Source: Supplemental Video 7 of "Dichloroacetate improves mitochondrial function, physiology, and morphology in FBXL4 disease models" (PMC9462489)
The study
The authors use C. elegans and zebrafish mutants and patient fibroblasts to study loss of FBXL4, a protein linked to mitochondria, and to test dichloroacetate (DCA), which activates the pyruvate dehydrogenase complex, as a candidate treatment.

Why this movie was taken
It is part of the tap-response tests on larvae exposed to chloramphenicol, an inhibitor of mitochondrial translation used as a stressor. It shows homozygous fbxl4 sa12470 zebrafish larvae at 7 days post fertilization, kept in 2.5 mM chloramphenicol together with 5 mM DCA (exposure began at 2 days). A companion movie shows mutants in chloramphenicol alone. This is a single transmitted-light view of several larvae in a dish, with no fluorescent marker. The part of the dish in view differs between the first and last frames. The bar is labelled only "100 pixel"; physical scale, frame interval and times of the taps are not given.

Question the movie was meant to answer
How do mutant larvae given both compounds behave when a tap stimulus is applied?

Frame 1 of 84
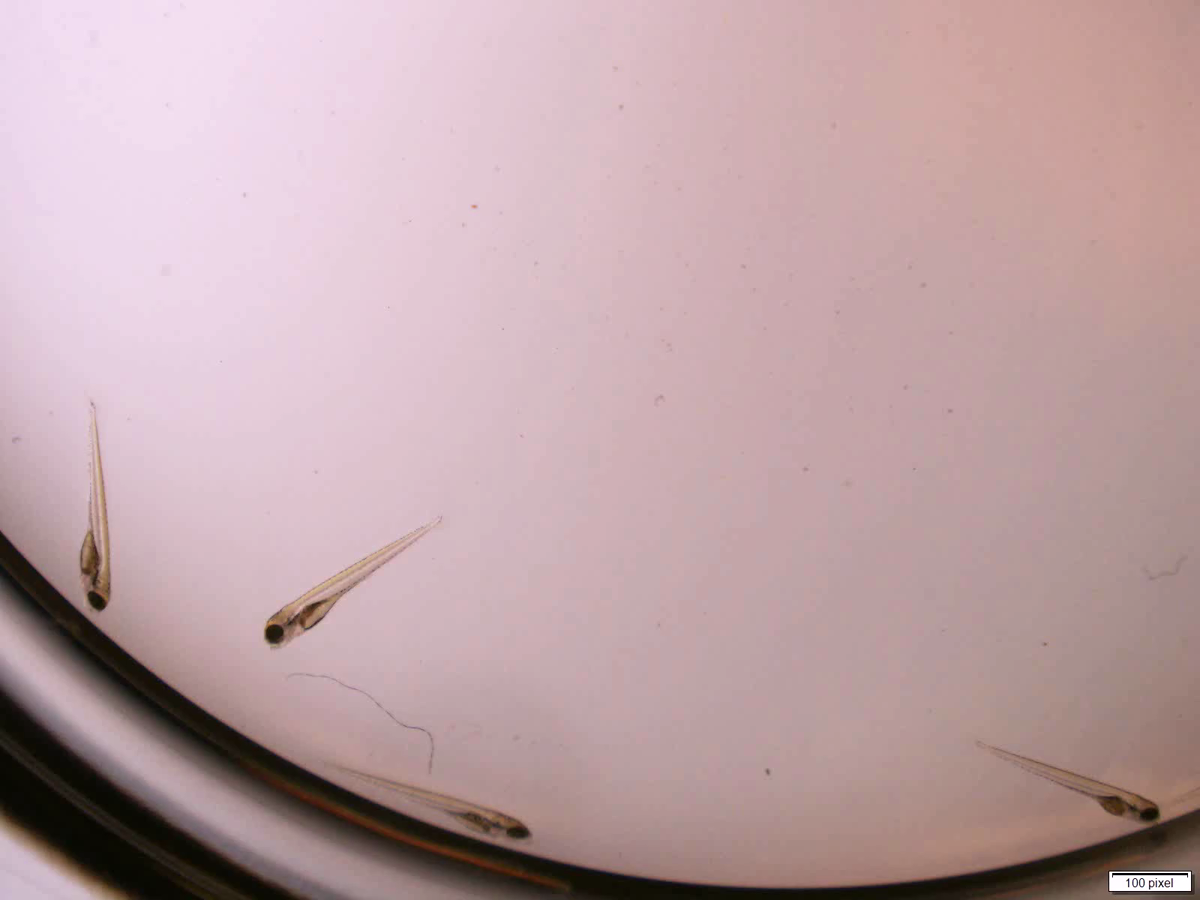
The system is the startle circuit of 7-day-old fbxl4 mutant zebrafish and the energy supply behind it. In healthy larvae, a tap excites hair cells, mainly in the inner ear. Their signal reaches hindbrain Mauthner cells, which drive motor neurons on the opposite side, and the trunk muscle bends the body into a C within milliseconds before the larva swims off. Neurons need ATP to restore ion gradients and muscle needs it to keep swimming. From other work, FBXL4 loss causes excessive mitophagy and mtDNA depletion (PMC11873123), and chloramphenicol further blocks synthesis of respiratory-chain subunits. DCA inhibits pyruvate dehydrogenase kinase, so more pyruvate enters mitochondrial oxidation. The taps will test whether this circuit still produces movement with both compounds present.

Four larvae are in view, all near the dish wall, with straight trunks and no bend under way. All four show one eye and the belly in profile; if the camera looks from above, they lie on their sides, suggesting poor balance or buoyancy. A dark mass fills the belly, probably liver or leftover yolk, and I see no clear inflated swim bladder, which would fit that posture: in other larvae, deflating the bladder abolishes righting without swimming (PMC10006170). One still frame cannot separate rest from paralysis, or show any benefit of DCA.

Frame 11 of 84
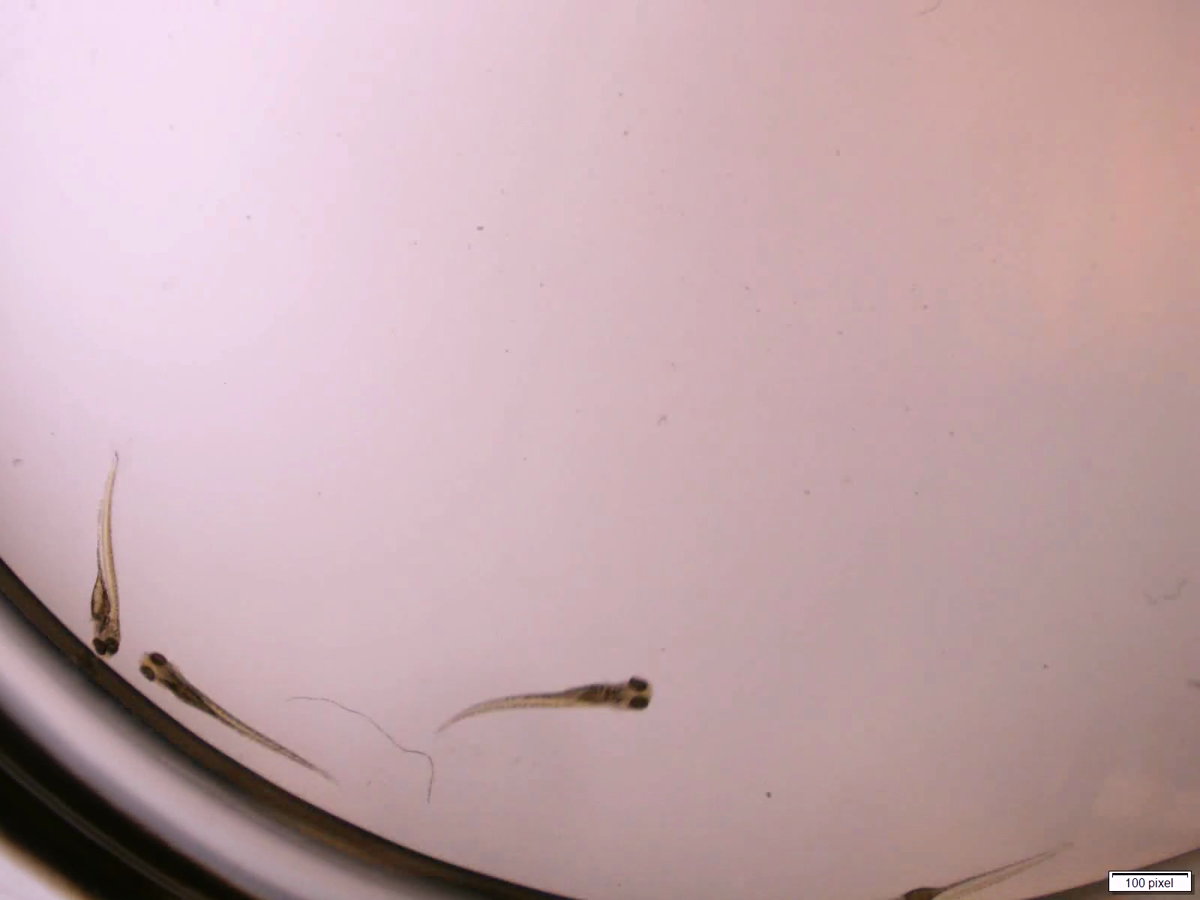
The startle circuit now produces movement. Frames 1 to 9 show one unchanging pose, steadier even than larvae at rest normally look, so they may be a held picture and do not tell how long the larvae rested. At frame 10 the rim and the larvae beside it blur while no trunk bends, probably because the plate is jolted by the tap. By frame 11 the larvae have moved or bent by more than the plate's small shift. One near the wall faces a new direction, another far along the wall has reversed, and one in open water has a curved tail, so trunk muscle is probably bending the body actively, rather than the larvae drifting with stirred water. The larva at the wall stays nearly in place but rolls and bends. None of the four was therefore paralysed, and enough ATP remains for at least one bout. The C-bend itself and its latency fall between frames.

Three larvae now show both eyes, so they have rolled toward upright. Side-lying is therefore not fixed, and vestibular reflexes probably right them during swimming. Whether DCA preserved this response needs the chloramphenicol-only larvae for comparison.

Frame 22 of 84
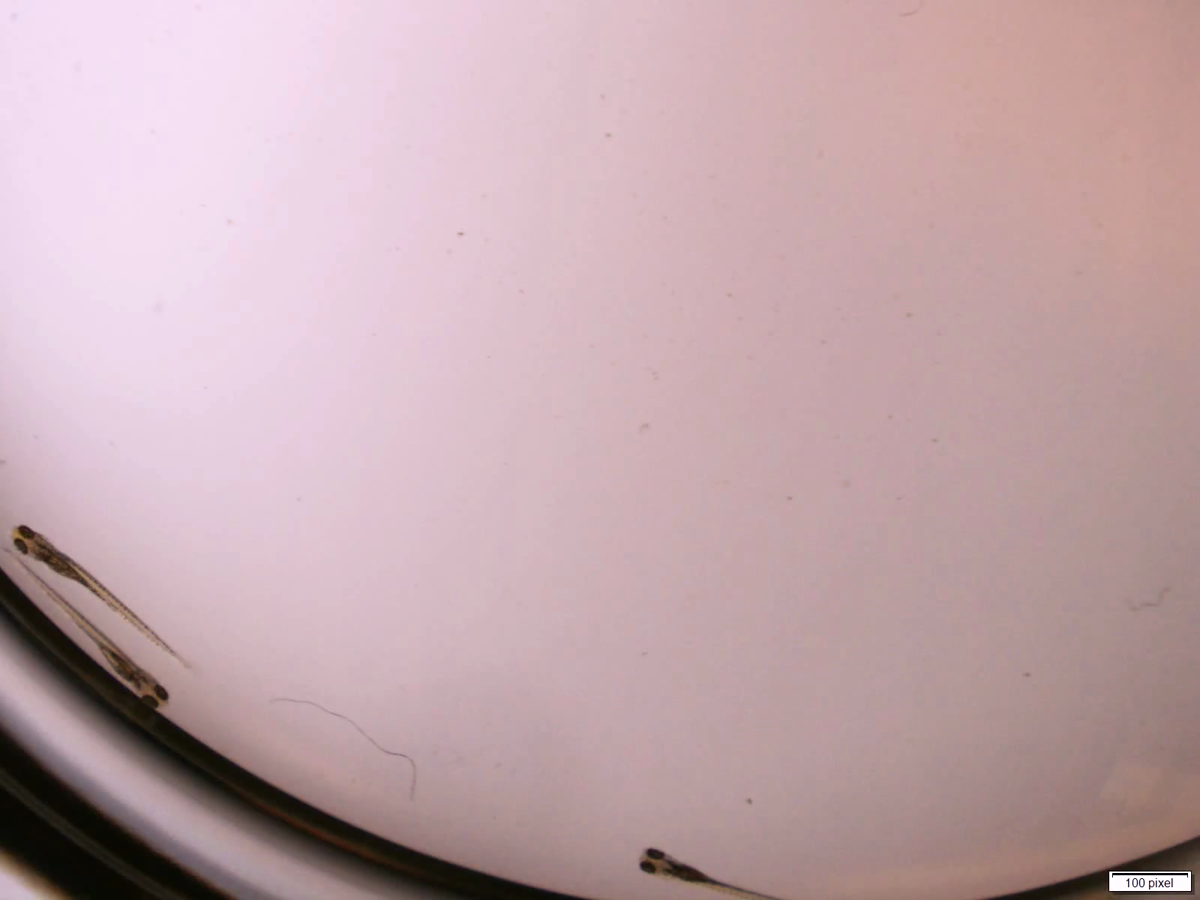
The startle circuit drives a bout lasting several frames, not a single twitch, and then most of the larvae fall quiet. The open-water larva keeps swimming through frame 15 and has almost left view by frame 17. Its neighbour moves along the wall past the turning larva, and the fourth reappears facing the opposite way. Muscle ATP therefore covers propulsion and turning as well as the first bend. The three in view then stay still from about frame 17 to 20, probably because swim circuits fall silent after a bout; fatigue is possible but cannot be told apart here.

The swimmer shows one eye at frame 13 and both at 15, so it rolls while travelling, which hints at imperfect vestibular control. The wall pair still show both eyes at rest, so an upright posture need not depend on swimming.

By frame 22 the dish shifts again, perhaps from another tap. The lower-wall larva advances beyond that shift, while the pair only move with the dish. Either they have not responded yet, or the stimulus fell below their threshold.

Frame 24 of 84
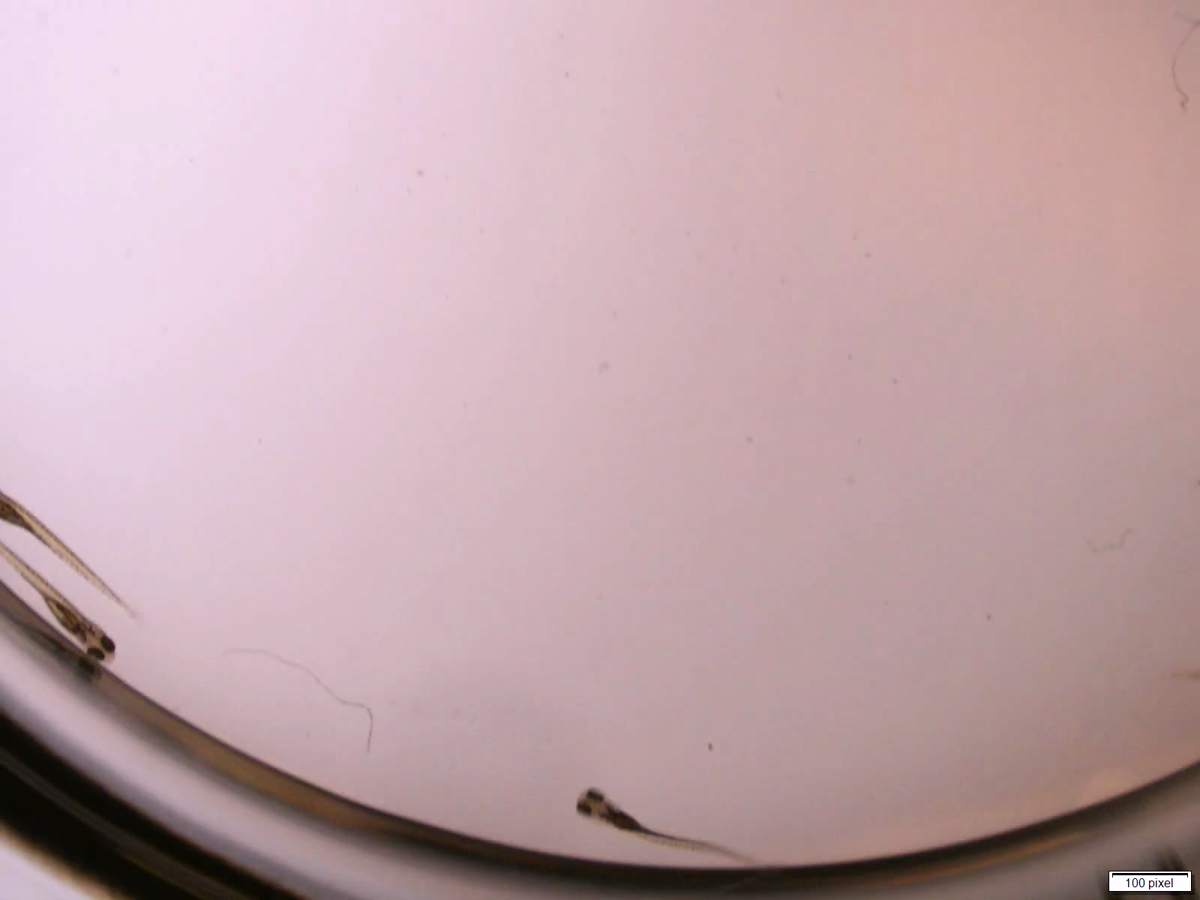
The startle circuit produces at most a small, uneven response here. Frame 23 repeats frame 22, so it cannot show whether the lower-wall larva paused after its advance. At frame 24 the dish shifts much further, and this larva moves ahead slightly more than the debris beside it, by about a tenth of a body length, its tail gently curved. It may simply be continuing the bout begun at frame 22, with trunk muscle contraction pushing it forward, although dish tilt or stirred water could account for so small a gain.

The pair by the wall again move almost exactly with the dish, straight-bodied, and the larva at the wall still shows both eyes. Both took part in the first bout, so they are not paralysed. Their silence could reflect a stimulus below threshold, habituation of the Mauthner pathway, slow recovery where ATP is limited, or a response yet to come. The shift may also be the experimenter moving the dish rather than a tap, so it cannot yet be scored as a failed startle.

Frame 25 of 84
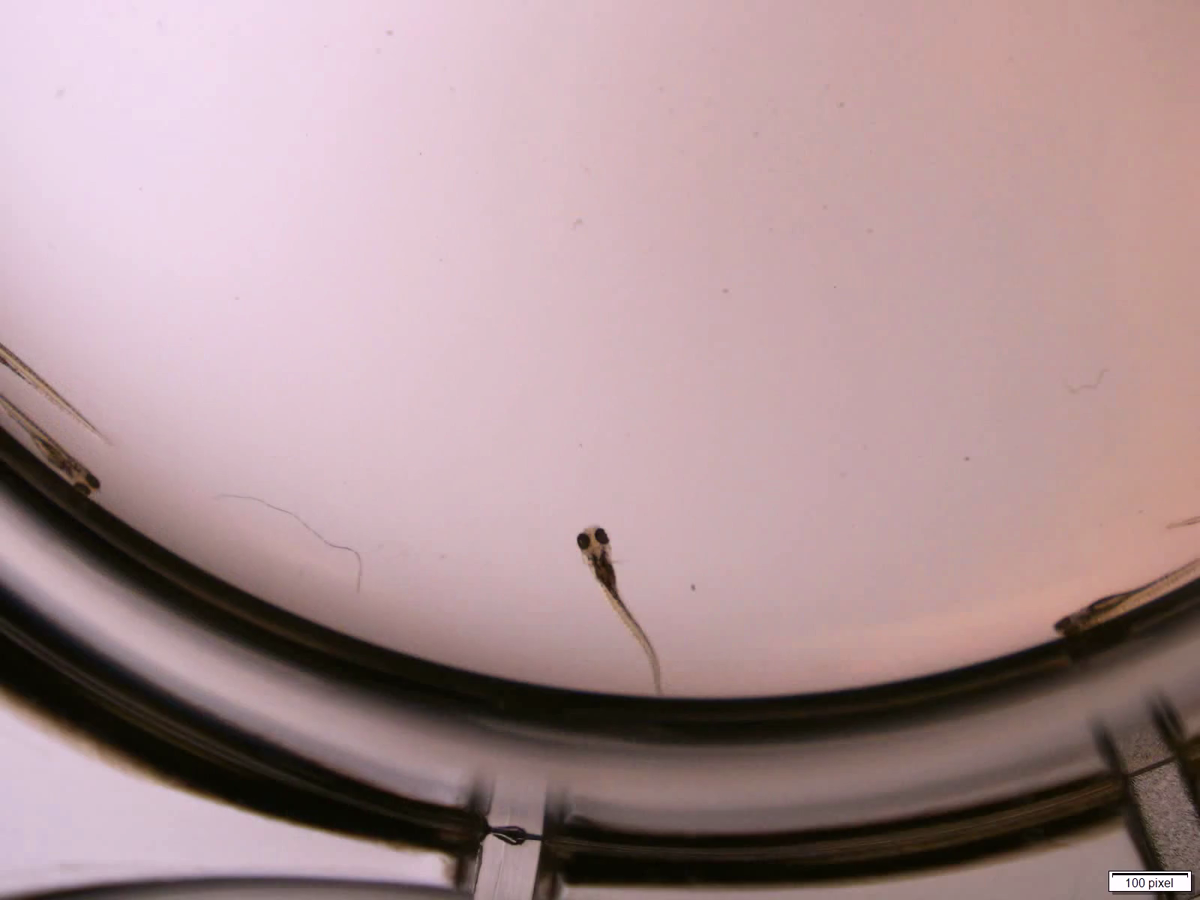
The startle circuit, or the spontaneous swim circuit, now drives a clear bout in the lower-wall larva. After allowing for another large dish shift, it has turned by roughly 50 degrees, pointing away from the wall, and its head has moved into open water. Its tail is curved, so trunk muscle on one side probably contracted more strongly to steer it. That makes the small advance at frame 24 more likely the start of active movement than stirred water. Both eyes show evenly, so it stays upright through the turn.

Another larva has appeared head-first along the opposite stretch of wall, where the previous frame showed none although that spot was in view. It therefore swam there, and may be the larva that left earlier.

The original wall pair still move only with the dish. Responsiveness thus differs between siblings under the same treatment, through threshold, habituation or energy supply. With the tap time unknown, neither movement can be firmly called a startle.

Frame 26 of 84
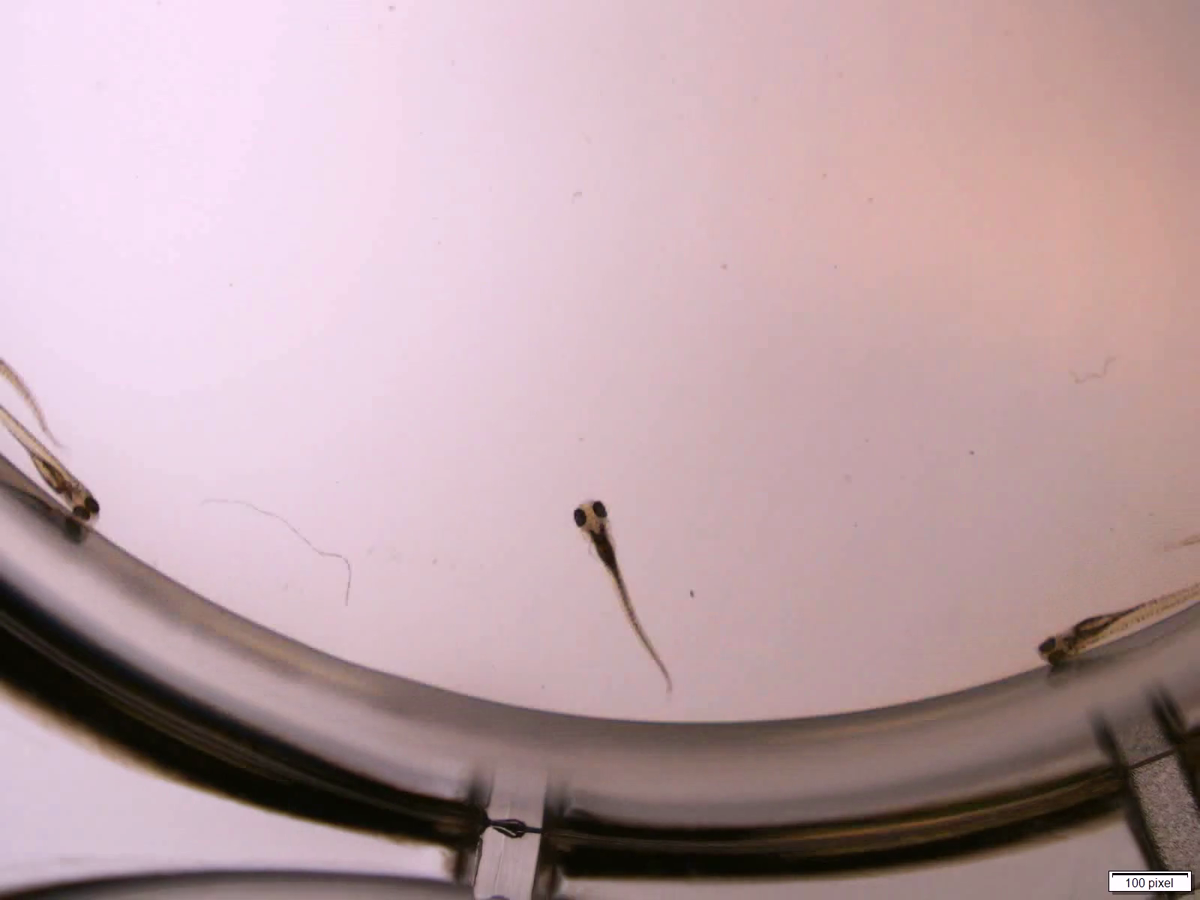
The swim circuits now recruit one of the two larvae that had stayed quiet. The neighbour of the wall larva has a curved tail where it was straight, and its tail tip has moved toward its head by more than the nearby debris shifted. Its trunk muscle is therefore probably contracting on one side and carrying it away. This favours a late response or spontaneous bout over lasting failure, since habituation or low ATP had not silenced it for good.

The open-water larva continues its bout: the tail straightens and the head advances slightly along its new heading. This fits the end of a steering bend, when motor neurons on that side fall silent and either opposite-side contraction or passive recoil straightens the body. It remains upright.

The water surface probably changed slope, because debris spreads apart while the dish supports barely move. Small shifts of the two wall-hugging larvae may therefore be refraction, and cannot be scored as responses.

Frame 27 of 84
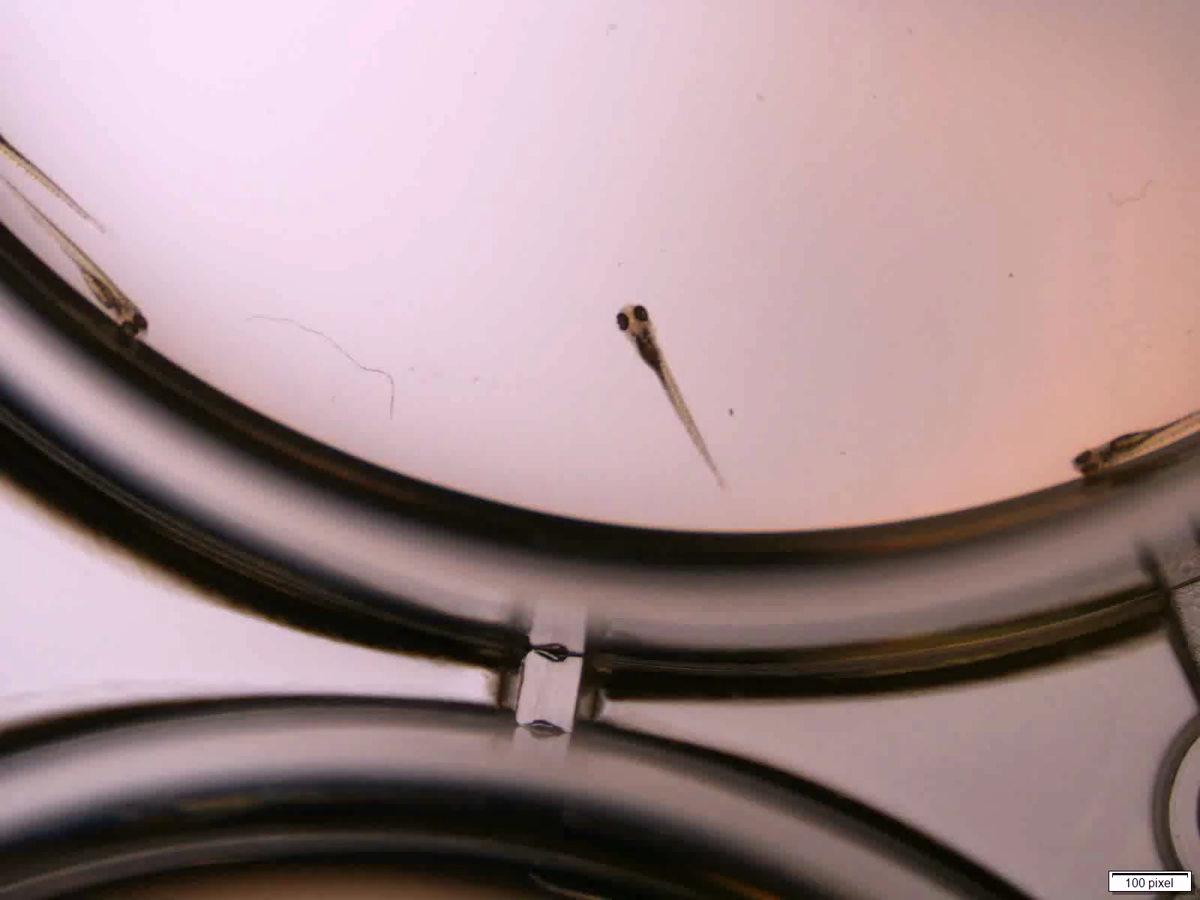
The swim circuits now complete bends more than they start new ones. The neighbour of the wall larva straightens its tail, so its bend at frame 26 was brief and reversible, not a fixed curvature; probably the motor neurons on the contracted side fell silent, and recoil or opposite-side contraction did the rest. The tail does not return to where it lay before the bend: compared with frame 25, its tip lies roughly a quarter of a body length further headward, beyond what the debris and the wall larva were carried. The bend therefore probably drove a small forward swim, although the head is out of view and refraction leaves the size uncertain.

The open-water larva also straightens its tail and gains only a small distance along its heading, still upright, which fits a slow glide or a last weak tail beat. Both larvae hugging the wall move nearly with the dish. A dish shift this large evokes no visible escape, so it may be repositioning or a stimulus below threshold; exhaustion cannot be inferred.

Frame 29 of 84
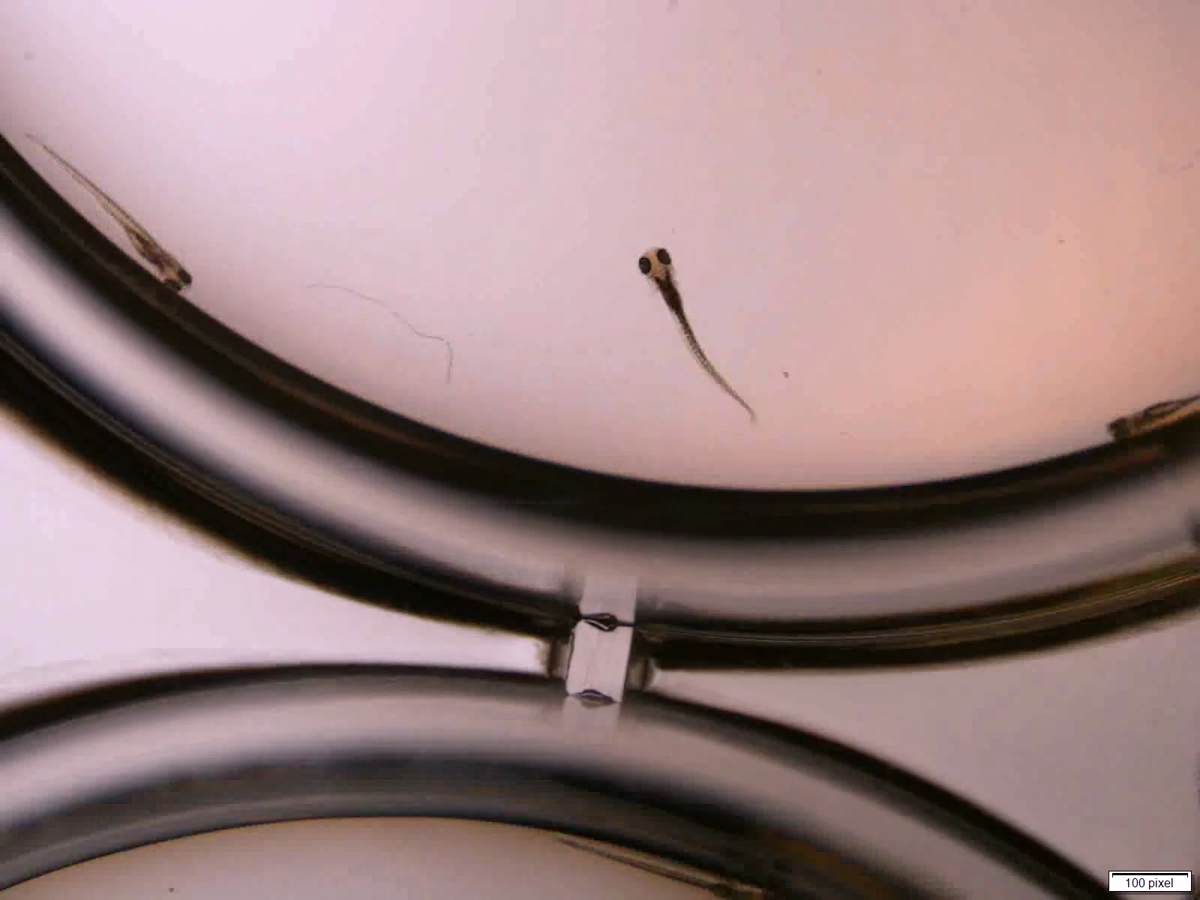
The swim circuits now carry the wall larva's neighbour away. After the dish shift, its tail should lie well inside the view, but it is gone, so this larva has travelled most of a body length or more in two frames. The brief bend at frames 26 to 27 therefore probably belonged to a propulsive bout, with spinal circuits alternating left and right trunk contraction, and ATP supply had not blocked swimming after the long quiet period.

The open-water larva bends its tail again and gains roughly a fifth of a body length along its heading beyond the debris shift. Its motor neurons have probably fired anew, so frame 27 was a pause between tail beats or bouts rather than a final glide. Both eyes still show evenly, so it remains upright.

The two larvae hugging the wall move nearly with the dish, and their small offsets could be refraction. Since the dish keeps shifting, tap-evoked and spontaneous swimming remain inseparable.

